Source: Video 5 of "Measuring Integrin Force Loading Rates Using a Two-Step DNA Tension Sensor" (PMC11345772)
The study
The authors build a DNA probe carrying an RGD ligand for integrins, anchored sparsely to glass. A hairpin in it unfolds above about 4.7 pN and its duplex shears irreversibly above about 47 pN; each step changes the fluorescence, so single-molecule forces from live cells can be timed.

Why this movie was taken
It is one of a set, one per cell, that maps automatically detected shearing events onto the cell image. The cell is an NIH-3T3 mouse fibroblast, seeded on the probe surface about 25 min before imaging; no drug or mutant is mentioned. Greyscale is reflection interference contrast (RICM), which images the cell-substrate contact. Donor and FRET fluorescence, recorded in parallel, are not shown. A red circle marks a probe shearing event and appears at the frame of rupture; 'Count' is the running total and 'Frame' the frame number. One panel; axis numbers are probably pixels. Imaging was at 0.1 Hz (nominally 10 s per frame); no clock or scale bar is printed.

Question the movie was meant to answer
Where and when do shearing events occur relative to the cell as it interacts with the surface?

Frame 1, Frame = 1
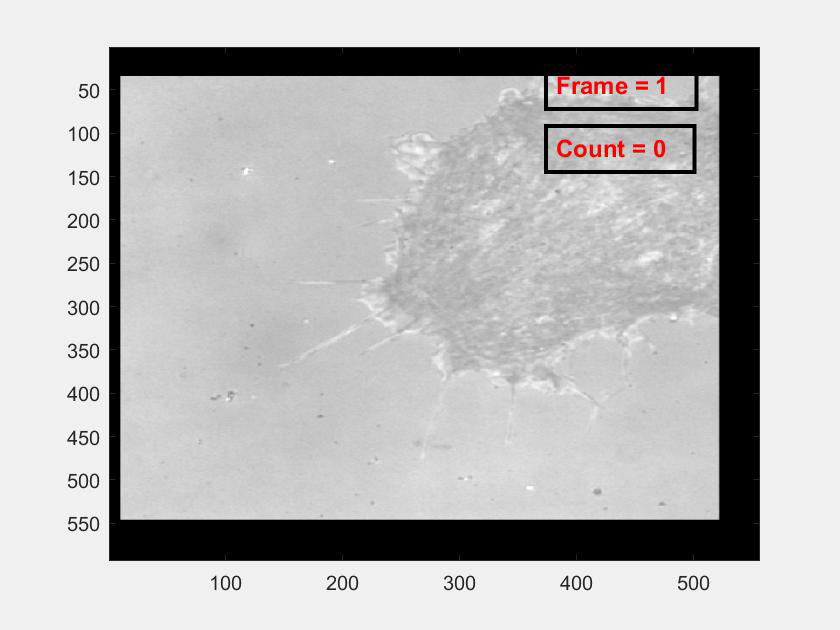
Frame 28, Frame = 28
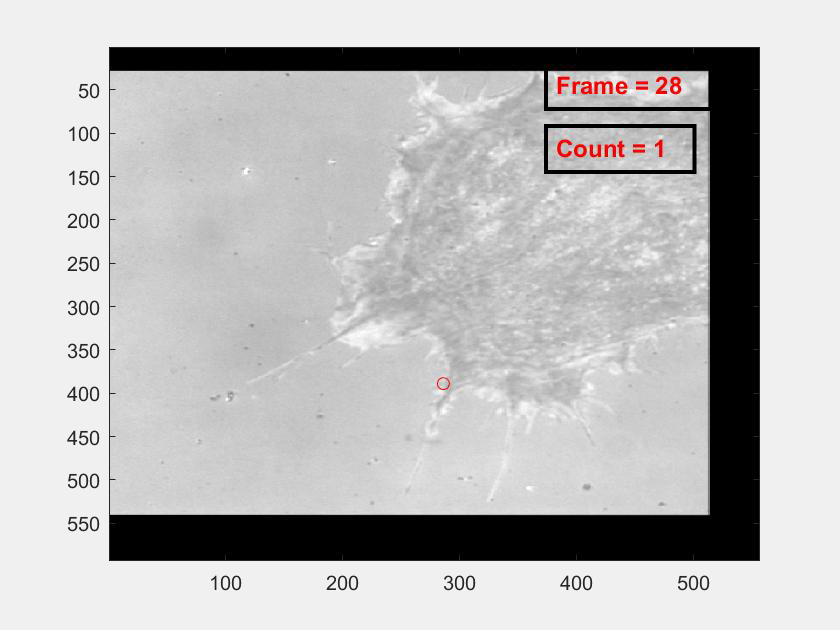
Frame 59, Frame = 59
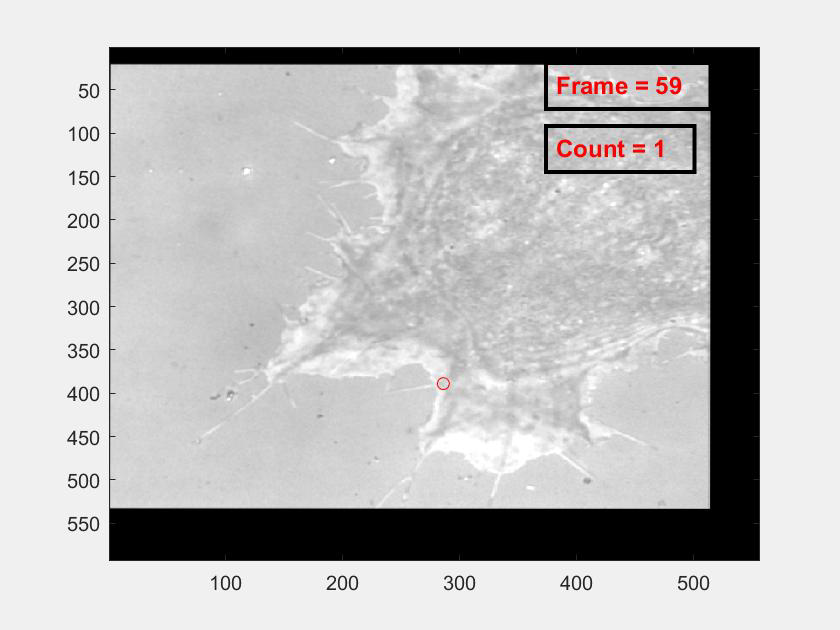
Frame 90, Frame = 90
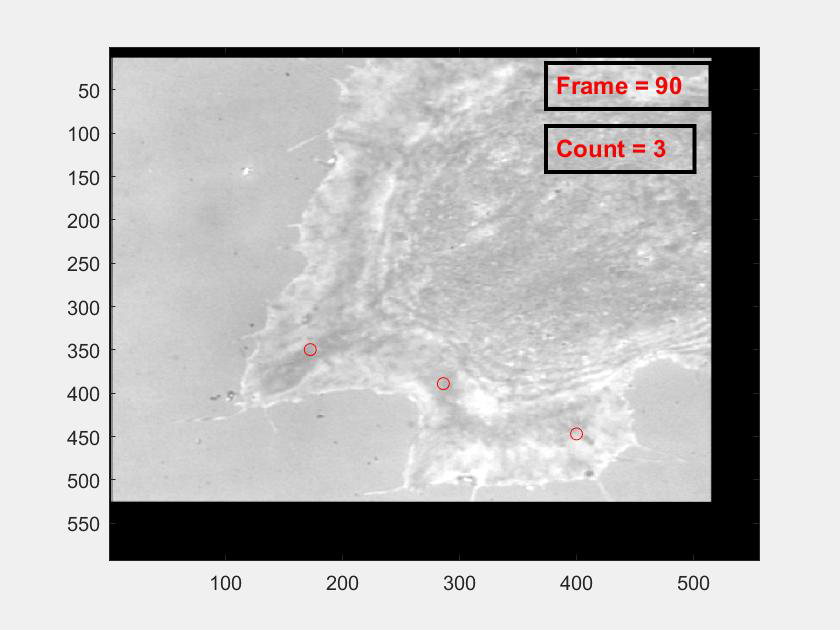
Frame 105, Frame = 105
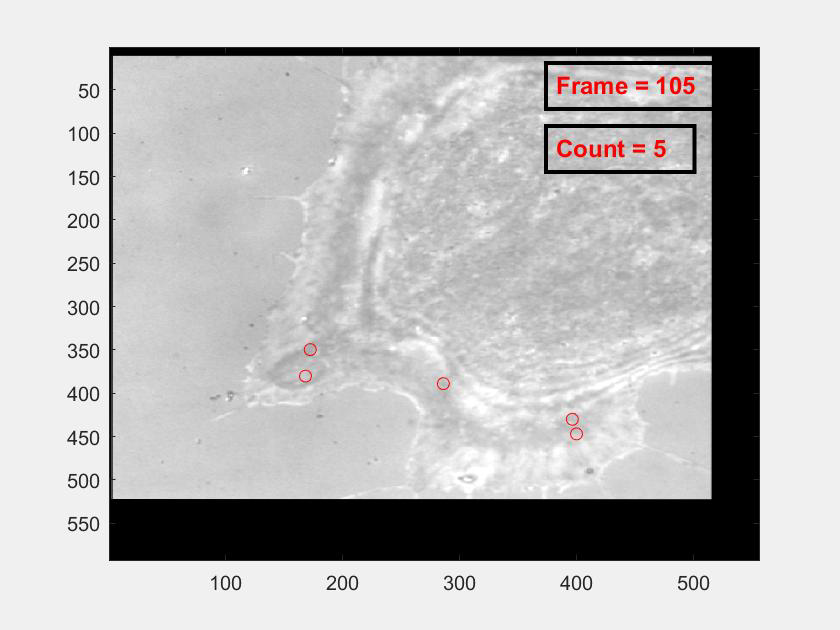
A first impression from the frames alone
The body-lamella border lies close to the margin of the first-frame footprint, and no rupture registers inside it. In frame 1 the fibroblast is one fairly uniform contact area. As the lobes become a lamella, a two-zone contact appears: a central domain, a pale and fringed moat, and a newer outer lamella. By eye the later border runs near the original lower and left margin, although it shifts outward and then inward. All nine marks lie at or beyond the frame-1 edge. The cell may keep a structural memory of its first contact zone, for example an actin arc, a rear boundary of adhesions, or glass already stripped of intact probes. Cell thickness around the nucleus is a simpler explanation of the border.

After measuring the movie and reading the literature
Inner cell border drifts around the first outline
In one fibroblast the inner border of the cell lies near the outline seen in the first frame but moves out and back across it, and although all nine force-probe ruptures fall outside that outline, three other cells do rupture probes inside theirs.

What could not be tested comes first: the movies carry no actin, adhesion or intact-probe signal, so no cause of the border or of the empty centre is established.

The rupture half of the observation is true for this cell: 0 of 9 marks lie inside a hand-drawn frame-1 outline, with one on the margin and one on bare glass. It fails elsewhere: 12 of 33 ruptures in cell #5, 17 of 40 in si_002 and 1 of 4 in cell #4 lie inside the first-frame footprint. This cell grew lobes onto new glass, and its periphery, where ruptures prefer to happen, left the old footprint.

The border half is partly true. The border moved outward on five of five rays, peaking at frames 109-127, then returned; travel was 20-73 px. Debris stayed fixed, so this is not drift; frame 160 is misregistered and was left out. At frame 190 four of five rays are within about 15 px of the first edge, with the corner 33 px inside; at frame 245 all five are within 16 px. Whether it copies the outline's shape is mixed. Subtracting the outline loosens the fit at frames 60 and 190 but tightens it at 90, 115, 150 and 245, most clearly at 115 (15.3 to 4.4 px). Five rays, a coarse outline and eye-placed guides cannot settle this. It counts against my reading and I have lowered its probability.

The best reading remains that the border is the foot of the thick cell body and follows the current body shape. Several fringes move together, as expected over a slope; height was not measured. In cell #5 a similar border travels with the cell, which argues against a mark fixed on glass, though not against a structure carried by the cell. Contractile arcs (PMC4714978) may contribute.

Probe stripping is a live contributor to the empty centre. The paper shows sheared probes under a cell at t=0 and throughout the body at 45 minutes. An empty centre here cannot be read as low force. Stripping is not complete, since three of three other cells counted still rupture probes there.

The source paper already reports peripheral shearing and earlier shearing under the body. What I read does not compare either with the first outline. What is left is the in-step outward and inward movement of one cell's body border, of low interest. Structural memory is not supported: it is neither tested nor needed, but a form carried by the cell is not excluded.

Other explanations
1. Structural memory of the first contact zone (about 10%). For: return to within 16 px on 5 of 5 rays at frame 245; shape match at four of six times; 0 of 9 ruptures inside. Against: drift of 20-73 px; border 33 px inside the corner at frame 190; moving border in cell #5; frame 1 is arbitrary, about 25 min after seeding. A mark fixed on the glass is disfavoured; a memory carried by the cell is untested.

2. Intact probes stripped from the footprint before imaging (about 35% as a contributor to the empty centre, about 10% as sole cause; compatible with the main explanation). For: sheared puncta at t=0 in Fig 3 and throughout the body at 45 min in Fig S26. Against: 3 of 3 other cells still rupture probes in old footprint. Untestable here: no donor or FRET images.

3. Contractile actin arc shaping the border (about 25% as a contributor). For: smooth arc, synchronous retraction at about frames 120-155. Untested: no actin label.

4. Registration or focus artefact as cause of the excursion (about 3%). Stage jumps at 106 and the frame-160 error are real, but the movement is smooth over many frames while debris stays fixed.

5. Small numbers: nine strictly filtered events, one off the cell, cannot map a low-force centre.

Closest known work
Nearest, opened: PMC11345772 (source). Same: peripheral shearing in 3T3 cells, and earlier shearing under the body. Left over: the overlay of ruptures and border on the first outline, done here for one cell (ruptures for four).

PMC2535565 (opened, keyword passages): boundary between lamellipodium and lamellum moves in spreading cells as new adhesions form. Differs: outer boundary, not the body border.

PMC4714978 (opened, keyword passages): transverse arcs move centripetally and fuse. Differs: no reflection imaging, no tension probe.

PMC5109487 (abstract from search; opened, keywords gave no match): integrin tension outside focal adhesions.

Classical work on reflection fringes in lamellae and on arcs flattening the lamella is recalled from memory and was not retrieved; leads only.

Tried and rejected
Two automatic frame-1 segmentations leaked into background; their distances were discarded for a hand-drawn outline. A first ring detector overcounted (104 for 33); the second matches the printed counts 9, 33 and 4 and gave 40 in si_002. I first used frame 190 alone to argue that the border does not follow the outline; the other frames from the same call do not agree, so that claim is withdrawn. Tracking on 180 and 135 deg before frame 100 jumps between fringes. The 105 deg ray has several fringes and was not tracked.

